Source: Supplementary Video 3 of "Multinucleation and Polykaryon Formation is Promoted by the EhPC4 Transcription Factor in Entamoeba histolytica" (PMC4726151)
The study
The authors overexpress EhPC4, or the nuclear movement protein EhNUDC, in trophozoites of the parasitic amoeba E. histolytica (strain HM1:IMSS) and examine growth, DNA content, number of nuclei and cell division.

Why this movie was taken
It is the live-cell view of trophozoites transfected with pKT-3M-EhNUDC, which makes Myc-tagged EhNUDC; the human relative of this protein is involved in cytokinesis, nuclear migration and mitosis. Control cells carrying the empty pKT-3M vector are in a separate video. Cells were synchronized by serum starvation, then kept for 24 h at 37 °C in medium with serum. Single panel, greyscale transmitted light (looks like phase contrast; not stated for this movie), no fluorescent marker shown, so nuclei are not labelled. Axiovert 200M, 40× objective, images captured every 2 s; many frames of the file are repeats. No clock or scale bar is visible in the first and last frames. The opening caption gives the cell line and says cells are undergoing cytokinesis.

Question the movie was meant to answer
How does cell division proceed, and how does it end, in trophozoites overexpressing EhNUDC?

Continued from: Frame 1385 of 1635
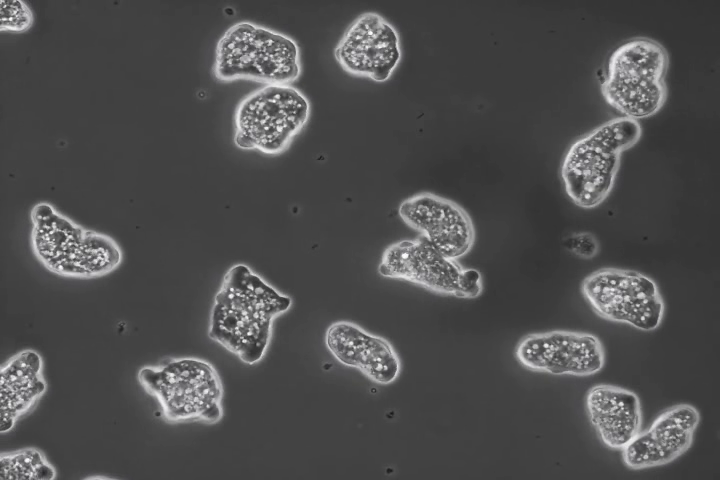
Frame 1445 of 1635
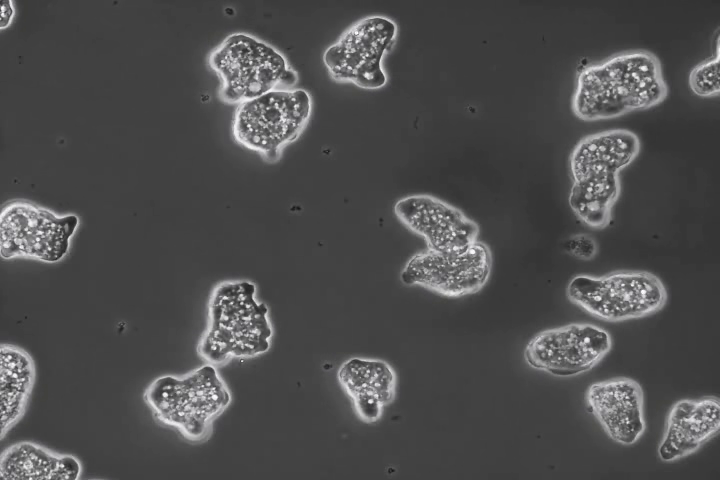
The re-fused cell behaves as one unit throughout this interval, which strengthens fusion over overlap. It rounds up somewhat, then pushes out a lobe that fills with granules, and no internal boundary or second outline reappears. Its projected area stays close to that of the original cell before it furrowed, as expected if the two daughters' contents were pooled again. Late on, it meets the amoeba below, but a bright boundary separates them, so fusing with its sister did not make it merge with any cell it touches. The former visitor stays independent: it rounds up, then extends a clear-tipped lobe.

At upper right, the upper amoeba loses its shallow waist and forks before broadening, so that was not division. Its partner detaches, forks, then lengthens with a waist of its own; bending is as likely as furrowing so far. The lower-right pair parts without a thread. In the close pair, the boundary becomes unclear late on, probably overlap again.

The lone left amoeba forks, then its outward lobe fills with granules as the body shifts that way, leaving clear corners behind, consistent with bleb-driven crawling.

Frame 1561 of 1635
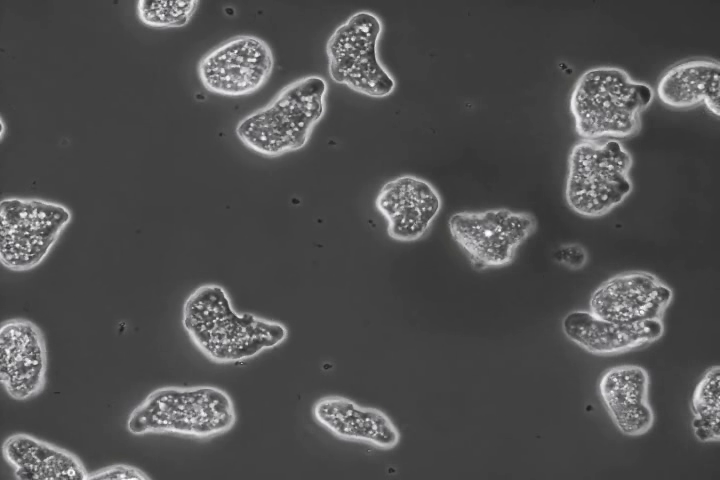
The re-fused cell remains one unit, further supporting fusion over overlap. It parts cleanly from the amoeba below, pushes out several clear-edged lobes, then draws into a bent body with one tapering lobe, and no second outline emerges. The concave bend lies beside that lobe, so protrusion explains it better than a new furrow. The former visitor stays separate and lengthens into a narrow oval.

The close pair proves to be two cells: their contact shrinks to a point and opens late without a bridge. While still attached, the lower one stretches outward and gains a dark, vesicle-poor waist; only after the contact opens does it pull its far lobe back and become compact. A constricted shape can therefore simply reflect stretching while anchored to a neighbour.

At upper right, the lower amoeba loses its waist, confirming bending, and blebs before touching its partner again. The upper-left pair parts without a thread; at lower right, two amoebae come to overlap, their boundary still traceable.

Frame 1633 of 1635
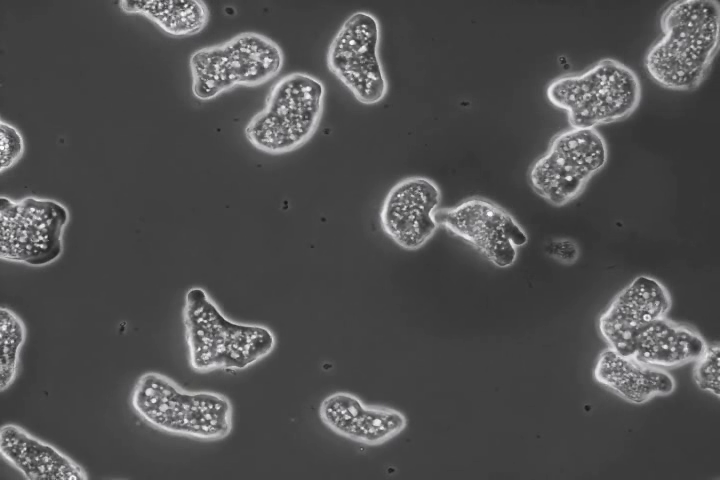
The re-fused cell remains a single crawling unit to the end: it withdraws its tapering lobe into a broad one and extends a clear-tipped protrusion at the opposite corner, with no second outline. The former visitor stays separate and bends into a kidney shape without a deepening furrow.

The close pair makes a final false "bridge". After a clear gap, the right-hand amoeba touches its neighbour through a thin, vesicle-poor process, probably a narrow protrusion that adhered; cytoplasmic continuity is not shown. At upper right, both amoebae push clear lobes that fill with granules while they stay joined at a narrow contact, again suggesting pressure-driven blebbing. At lower right, a third amoeba joins the overlapping pair, whose boundary is partly obscured.

Overall, the one traceable division furrowed, regressed, severed on its second attempt, and was then undone when the two daughters crawled back together and very probably fused. Attributing either the delay or the re-fusion to EhNUDC would need many divisions scored beside vector cells.

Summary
*E. histolytica* trophozoites pressurize granular endoplasm inside a contractile cortex; the same mechanics plausibly drive crawling, blebbing and furrowing. The file holds about 273 distinct images, one every six frames, so at the stated 2 s per image it spans about 9 minutes. One division is traceable. A two-lobed cell (frame 1) furrowed by 105, formed a bridge by 217 and a short, thin thread by 273 (about 1.5 min). The thread stalled, and from about 430 the link re-widened (to 609), so the furrow regressed. A second constriction began by 693, made a thread that had almost faded at 861, and broke by 865 (4.8 min). Thinning came mainly with cell-body rounding and withdrawal, fitting cortical contraction and endoplasm drainage, with possible traction.

After the break the larger daughter stayed alone while the smaller joined a crowd with the former visitor. The smaller then crawled back, touched its sister by 1321, and the two became one body between 1348 and 1351 (about 7.5 min). That body stayed single to the end, while the former visitor stayed separate.

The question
Largely answered for one cell. An EhNUDC-transfected trophozoite furrowed to a thread, partly reversed, constricted again and separated into two cells, without visible cutting by a neighbour, although the visitor pressed on the smaller daughter as the thread faded and broke. About 2.7 min later the two daughters very probably re-fused, so the division ended in one cell. Both daughters can be followed to the fusion, and sizes agree: the smaller partner is about three quarters of the visitor's projected area, and the two partners add up to the fused body, which is close to the original cell. In the vector movie, one pair also narrows, re-widens and narrows to a thread before severing (about frame 1410 of 1827), and its daughters stay apart to the end. Reversible furrowing therefore is not special to EhNUDC cells. In the EhPC4 movie a long thread breaks and the daughters later also seem to merge, though crowding makes that less certain. One division per condition, with unlabelled nuclei, cannot show an EhNUDC effect.

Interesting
First, furrowing regressed and restarted (430–693). Cytokinesis may remain reversible until severing, perhaps by cortical relaxation. I am confident of the re-widening and that vesicles entered the neck, less sure of free mixing. Labelled actin and myosin II, plus photobleaching of a cytosolic fluorescent protein across the neck, would test this in control and EhNUDC cells.

Second, fully separated sisters re-fused (1348–1351), abruptly and after ordinary adhesive contact. Earlier work in this species reported 8 of 40 divisions ending with the halves fusing, but before the bridge was cut [PMC2659751]; re-fusion after severing would be another route to multinucleate cells. Other touching neighbours, including the visitor, showed no sign of fusing, so sisters may be favoured, which one case cannot establish. Confidence is high for fusion and fairly high for the partners' identity. Differently labelled populations, a nuclear dye and lineage tracking would show whether sisters fuse preferentially.

Third, clear blebs repeatedly filled with granules, sometimes moving the cell (1225–1445) but often not. Adhesion or competing protrusions may decide whether pressure becomes travel. The filling is clear, the mechanism a guess. Myosin inhibition, altered substrate adhesion and cortical actin imaging would test it.

